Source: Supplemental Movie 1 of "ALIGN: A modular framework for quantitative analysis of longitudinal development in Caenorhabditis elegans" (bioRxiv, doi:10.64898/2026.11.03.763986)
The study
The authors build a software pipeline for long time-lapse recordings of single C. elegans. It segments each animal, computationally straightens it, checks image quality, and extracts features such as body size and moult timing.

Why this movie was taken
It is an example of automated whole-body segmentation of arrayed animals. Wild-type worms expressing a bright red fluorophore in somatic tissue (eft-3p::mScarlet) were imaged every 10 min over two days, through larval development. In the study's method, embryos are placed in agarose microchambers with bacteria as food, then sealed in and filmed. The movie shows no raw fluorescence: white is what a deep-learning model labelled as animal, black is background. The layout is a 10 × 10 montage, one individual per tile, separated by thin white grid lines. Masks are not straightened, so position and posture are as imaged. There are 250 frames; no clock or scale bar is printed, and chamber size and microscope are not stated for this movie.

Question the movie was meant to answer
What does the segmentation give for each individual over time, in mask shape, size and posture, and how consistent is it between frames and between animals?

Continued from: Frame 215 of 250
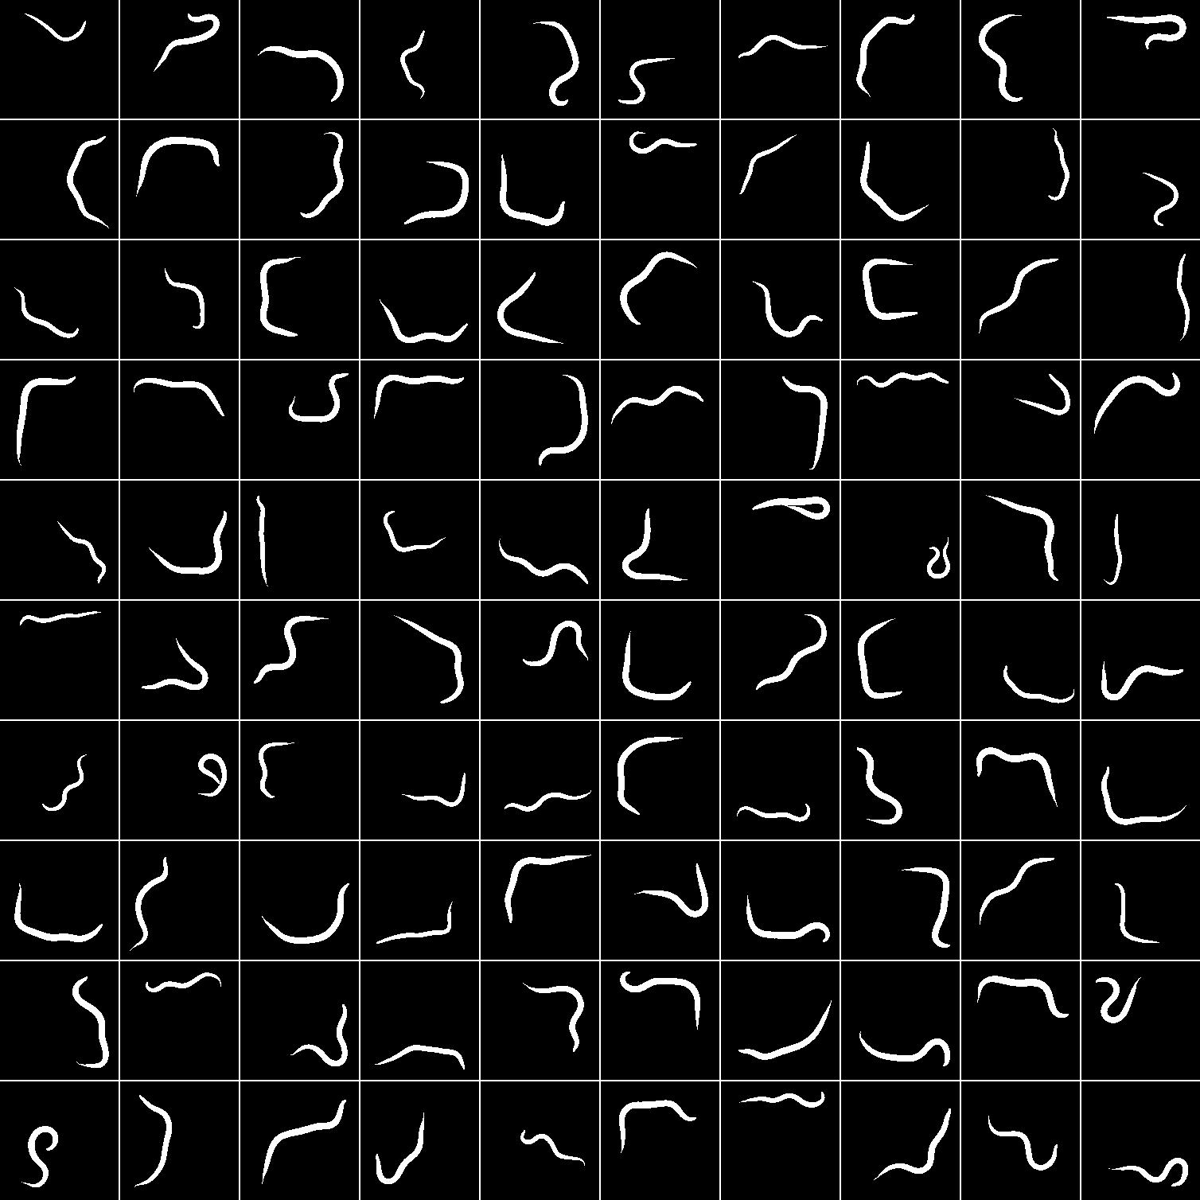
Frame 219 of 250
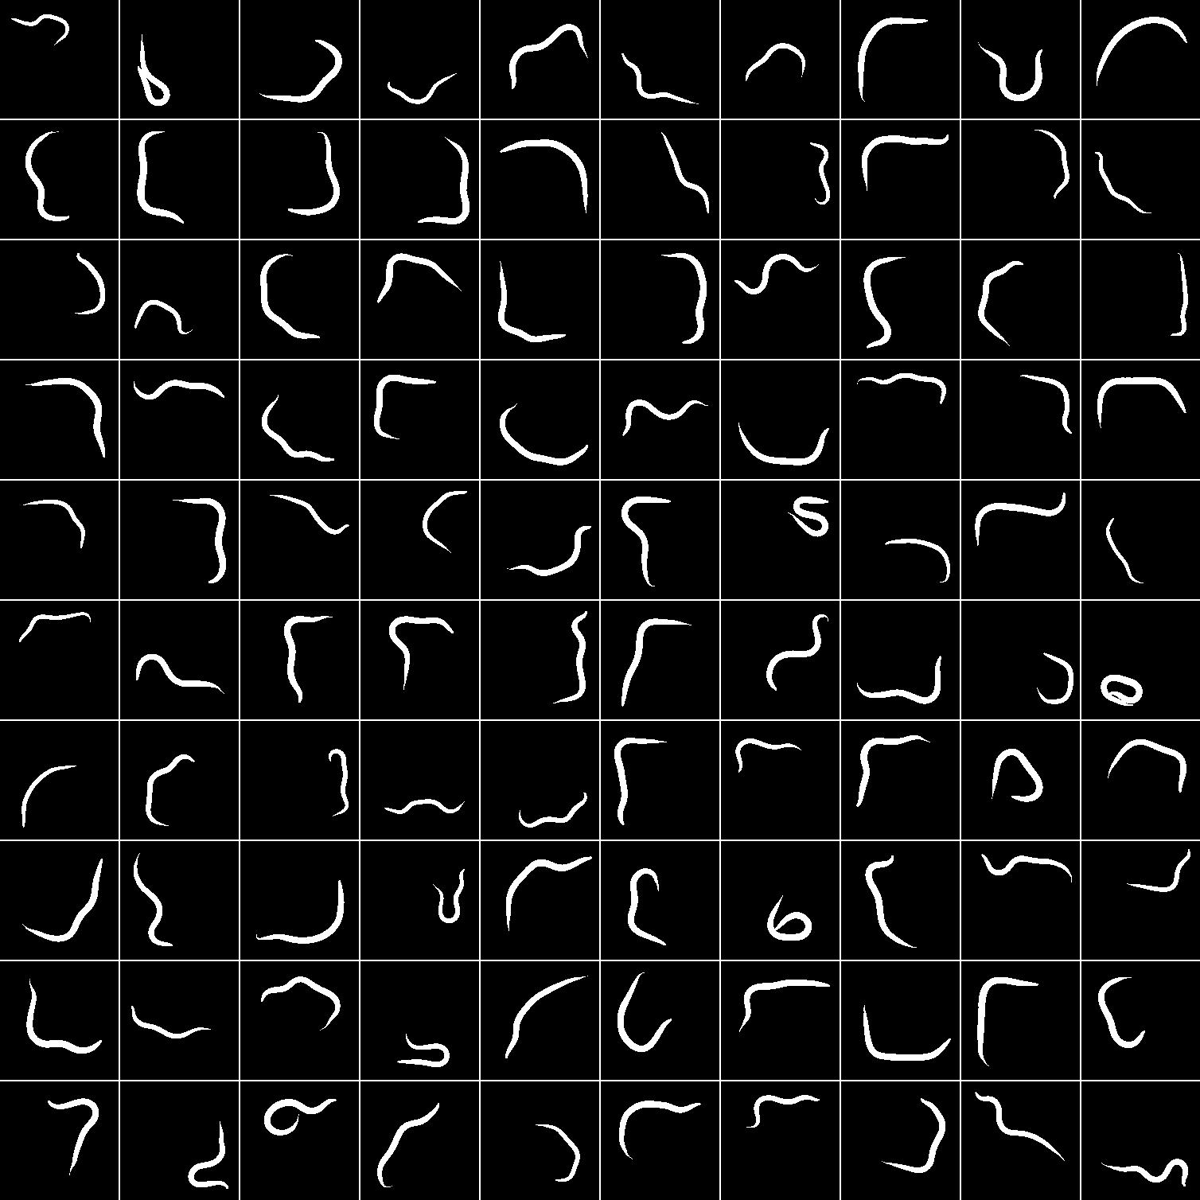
Most larvae are still crawling actively over these 40 minutes, to about 36.3 h, while body area rises by about 5%. The fourth animal of the third row left its corner within 10 minutes and moved along other walls, and it enlarged throughout, so that stay was probably dwelling, not moulting sleep.

The strongest local stays are now in two thin animals, and growth separates them. The last of the third row keeps to one wall, changes its bends and slowly enlarges, which fits feeding in place. The last of the fifth row also bends within nearly the same place but is not enlarging. About 32 h past hatching, it is probably at the late second moult of the slow growers, moving in bouts. The masks show no pumping to confirm either.

Folding can also last longer than one view. The sixth animal of the sixth row stays folded or looped for about 20 minutes, then extends along a wall by the last view. Its muscles and motor circuit therefore still work. At its tightest, neighbouring body parts partly merge in the mask, making length unreliable.

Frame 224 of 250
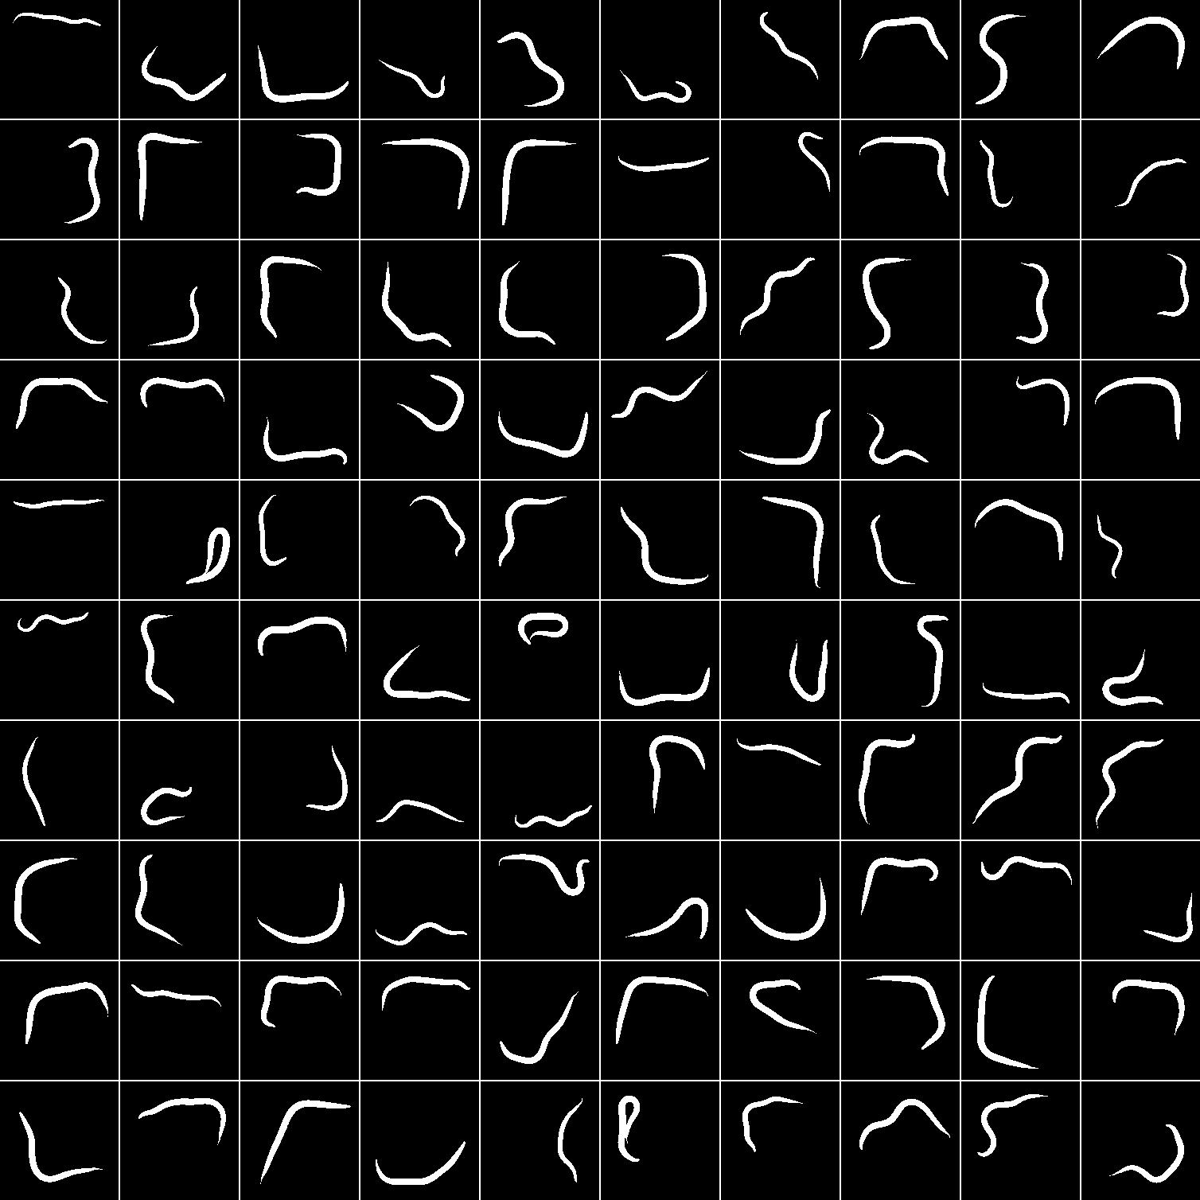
Most larvae are still roaming their chambers over these 50 minutes, to about 37.2 h, and the population gains about 5% in body area. About a tenth of the stout animals have stopped enlarging, as the earliest hatchers reach roughly 36 h of age. With three growth pauses behind them, the next should be the moult from L4 to adult.

The second animal of the second row fits this. It settles into a corner by 36.5 h and keeps the same right-angle bend for 40 minutes, the steadiest pose here, while its growth has almost stopped. A static single bend is common in lethargus (PMC4099128), though the chamber corner could impose it. The ninth of the ninth row held a corner for about 40 minutes with little growth, then slid to another. The thin ninth of the sixth row stays along one wall, flexing slightly, and is not growing either.

The last animal of the sixth row stays folded for about 40 minutes, then begins to open, so folds can persist. It kept enlarging. The last of the third row also grew while staying local, which favours dwelling, whereas the last of the fifth row did not.

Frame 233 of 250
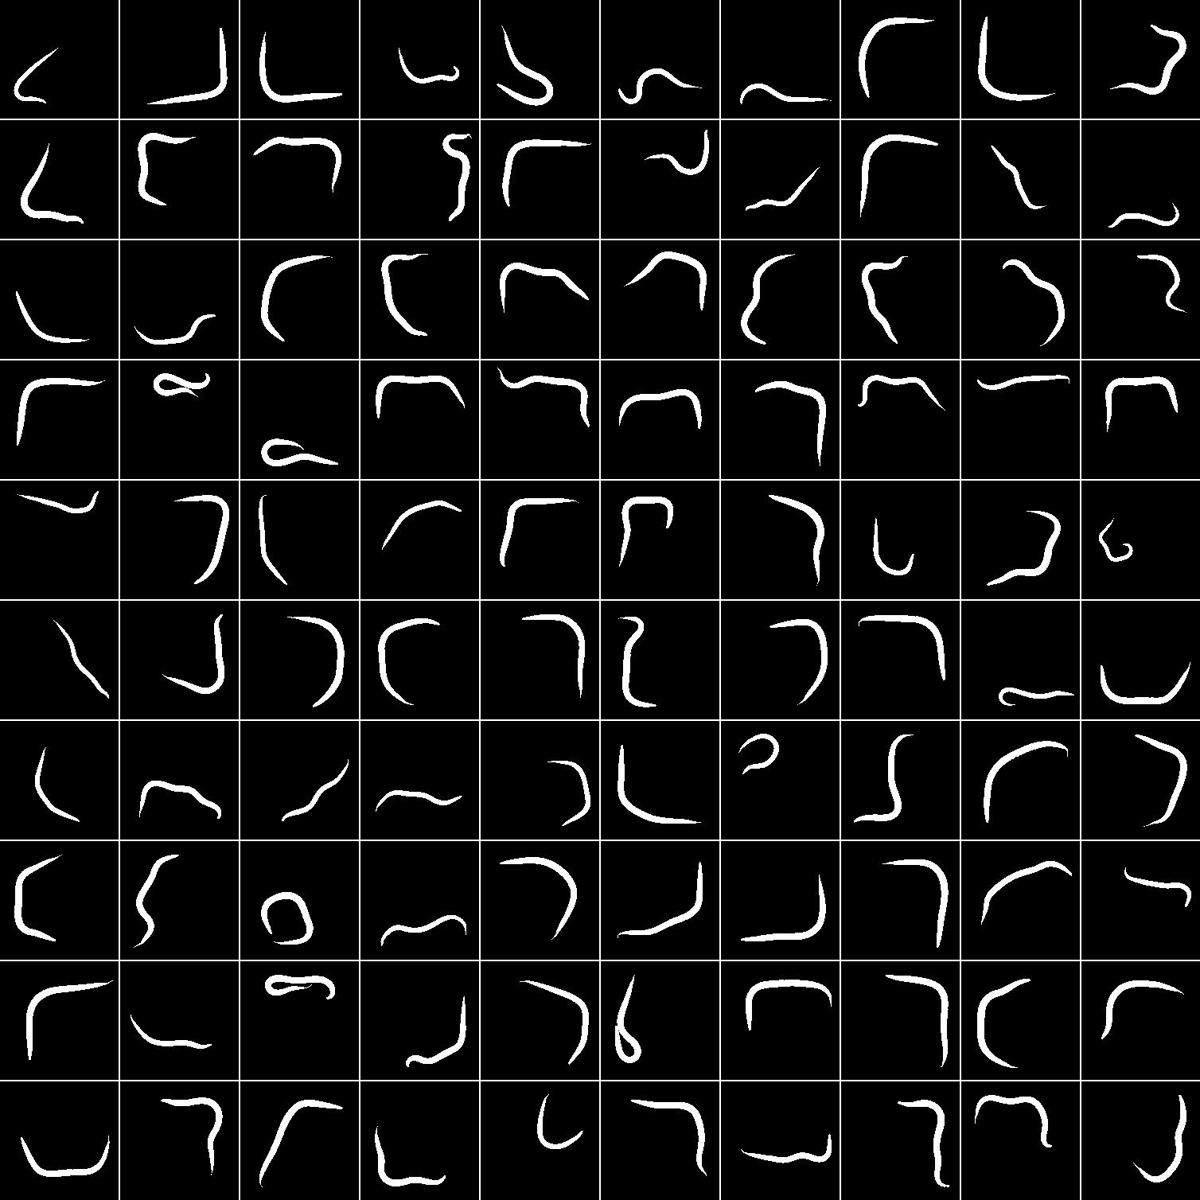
Many of the stout worms now stop growing and stay put over these 90 minutes, to about 38.7 h, as they reach about 37 h past hatching. By the end roughly two in five of them have barely enlarged for an hour, and they hold almost the same pose in about two of every five steps between views. Thin animals mostly keep crawling and growing. This is the fourth growth pause, so it probably marks the moult from L4 to adult, loosely shared because most animals hatched within a few hours.

The third animal of the first row keeps an L-shaped bend in one corner throughout. The first of the fourth and ninth rows hold right-angle bends for about 80 minutes. None of the three is growing by the end, which favours lethargus over feeding in a corner, although the masks show no pumping.

Other stays end. The second animal of the second row kept its corner bend until about 37.7 h, over an hour in all, then moved. The fourth of that row held a corner until about 38.3 h, then was wavy 20 minutes later. The thin ninth of the sixth row has stayed on one wall for about two hours without enlarging. Its changing bends are compatible with a moult broken by movement.

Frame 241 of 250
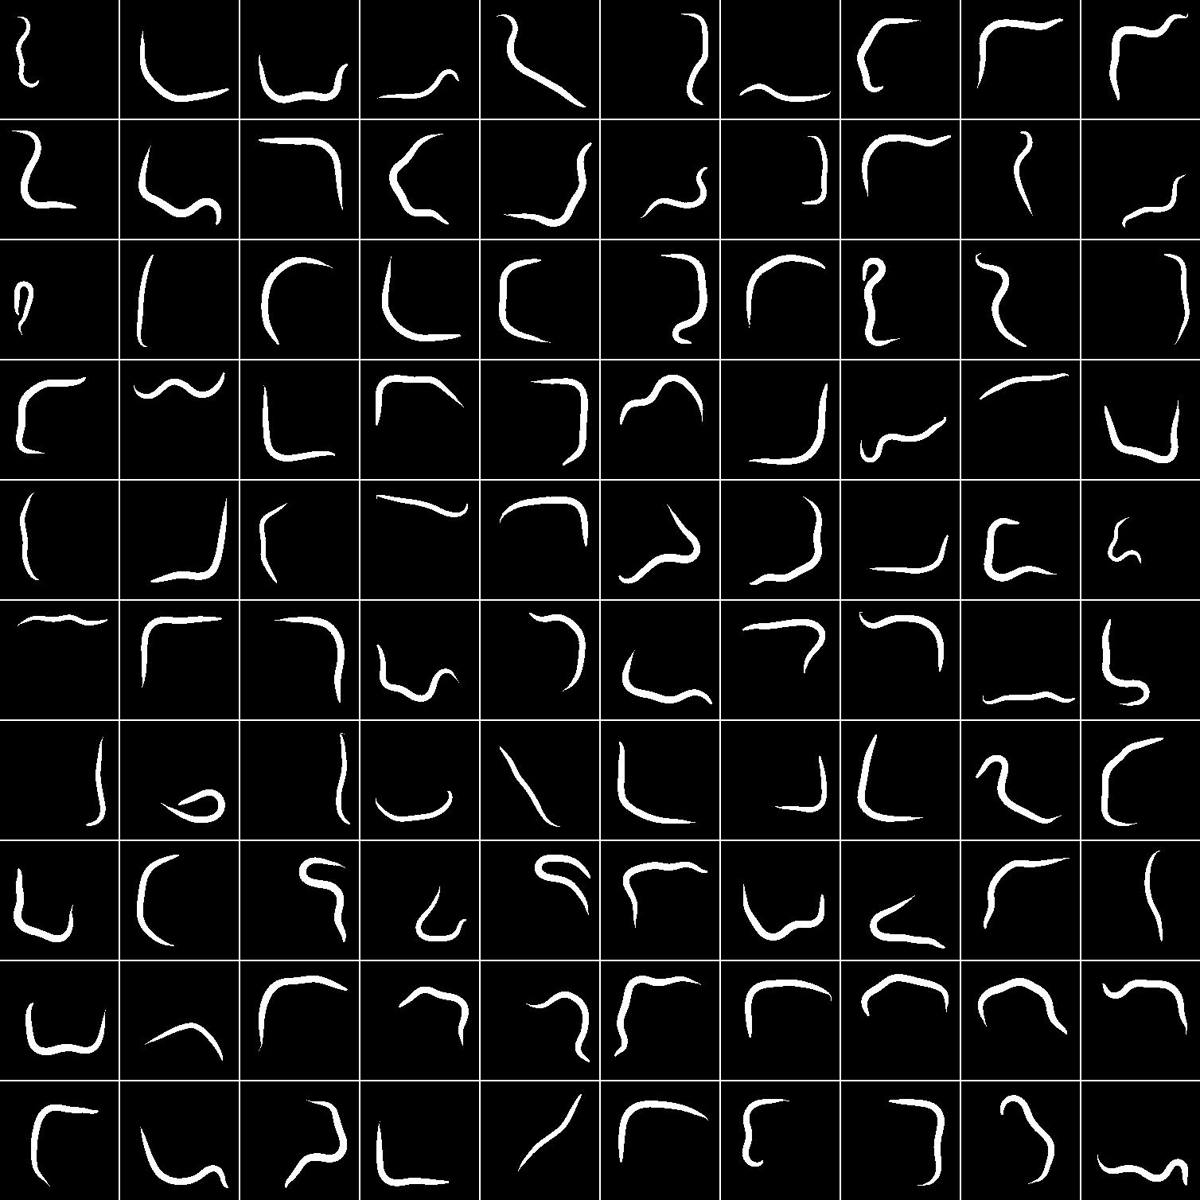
Two of the large resting worms resume moving over these 80 minutes, to about 40 h, and both resume growing, so their rests were probably the moult from L4 to adult. The third animal of the first row kept its L-shaped bend, apart from brief lifts of one end, until about 39.5 h, at least 2.3 h in all, then bent into a wavy U. The first of the ninth row held its corner until about 39.3 h, roughly two hours, then bent strongly within 10 minutes. Both match the usual 2–3 h of lethargus (PMC3699835) and enlarge by several percent around waking, but the masks cannot show stopped pumping or a shed cuticle.

Other stays continue: the eighth animal of the second row and the sixth of the seventh hold their corners throughout and do not grow. The first of the fourth row folded by about 39.2 h, and its body also enlarges again. The thin ninth of the sixth row leaves its wall in a fold at about 39.5 h and gains about a tenth in area, as expected after a moult.

About half the stout worms' steps between views still show almost no change of pose, so quiet is widespread though not simultaneous. Thin animals mostly keep crawling.

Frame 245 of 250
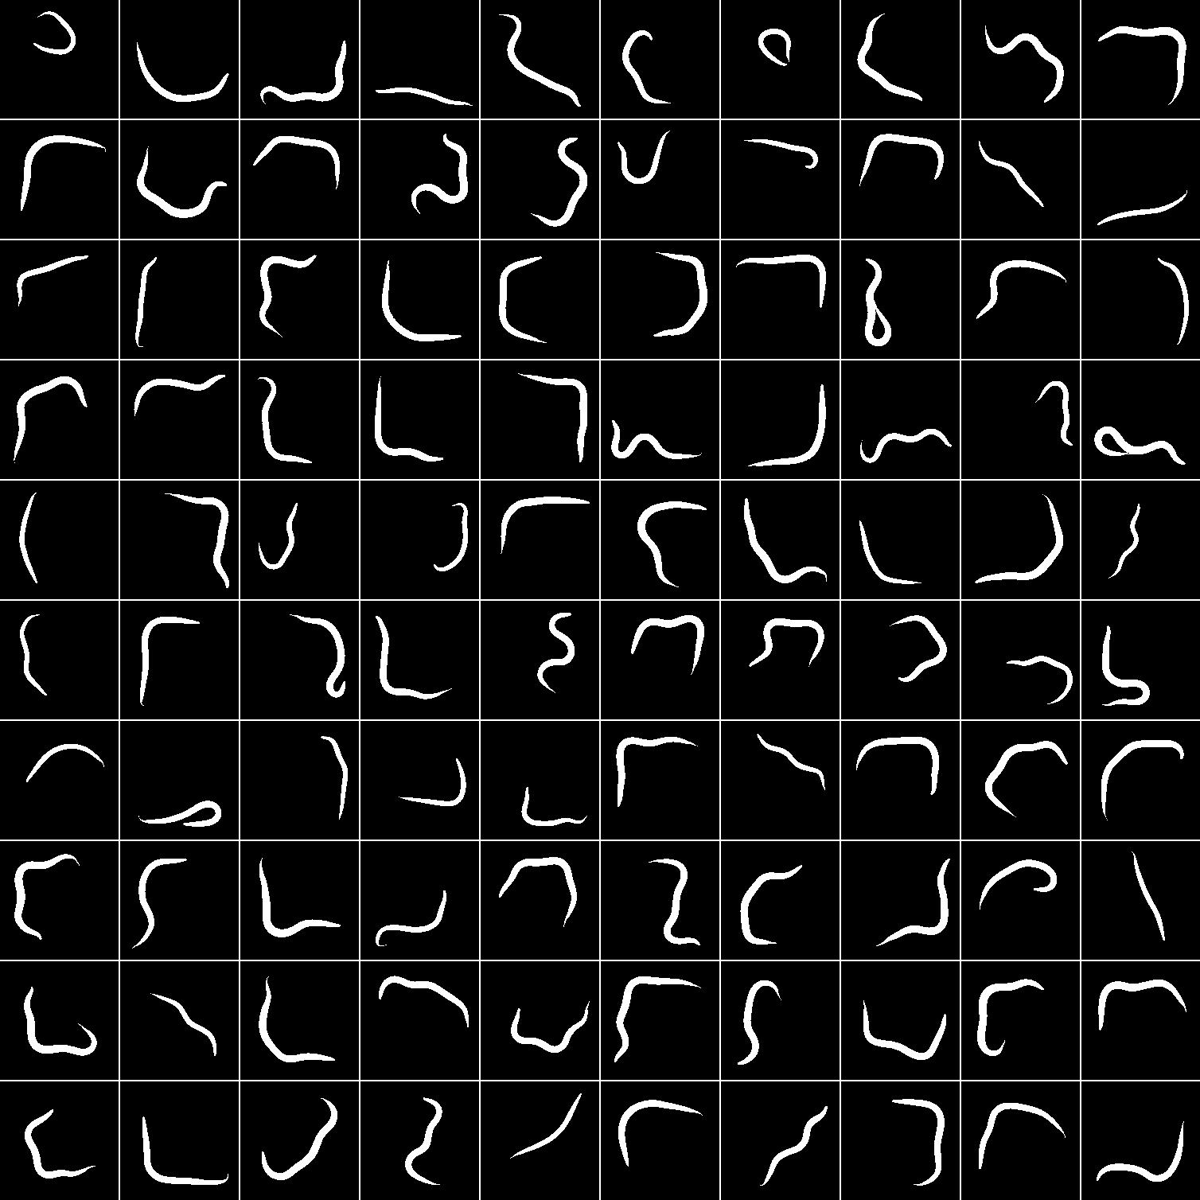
Two long corner-resters wake over these 40 minutes, to about 40.7 h, and start growing again, while other worms stay put. The eighth animal of the second row and the sixth of the seventh both leave their corners within 10 minutes, after at least 80 minutes there, and each gains about 7% in area by the end. Movement and growth restarting together fit the end of the moult from L4 to adult better than long dwelling. The seventh-row animal then coils into a tight knot by 40.5 h and lies along another corner 10 minutes later, so its body-wall muscle is fully working.

The fourth animal of the third row, the seventh of the fourth, and the sixth and eighth of the tenth keep nearly fixed bends throughout without enlarging, as expected of later hatchers still in that moult. The thin second animal of the third row stays straight on its wall and is not growing either. It is probably one moult behind. The masks show no pumping in any of them.

The ninth of the sixth row, growing again, now leaves its wall and bends freely. Across the population body area rises by about 4%.

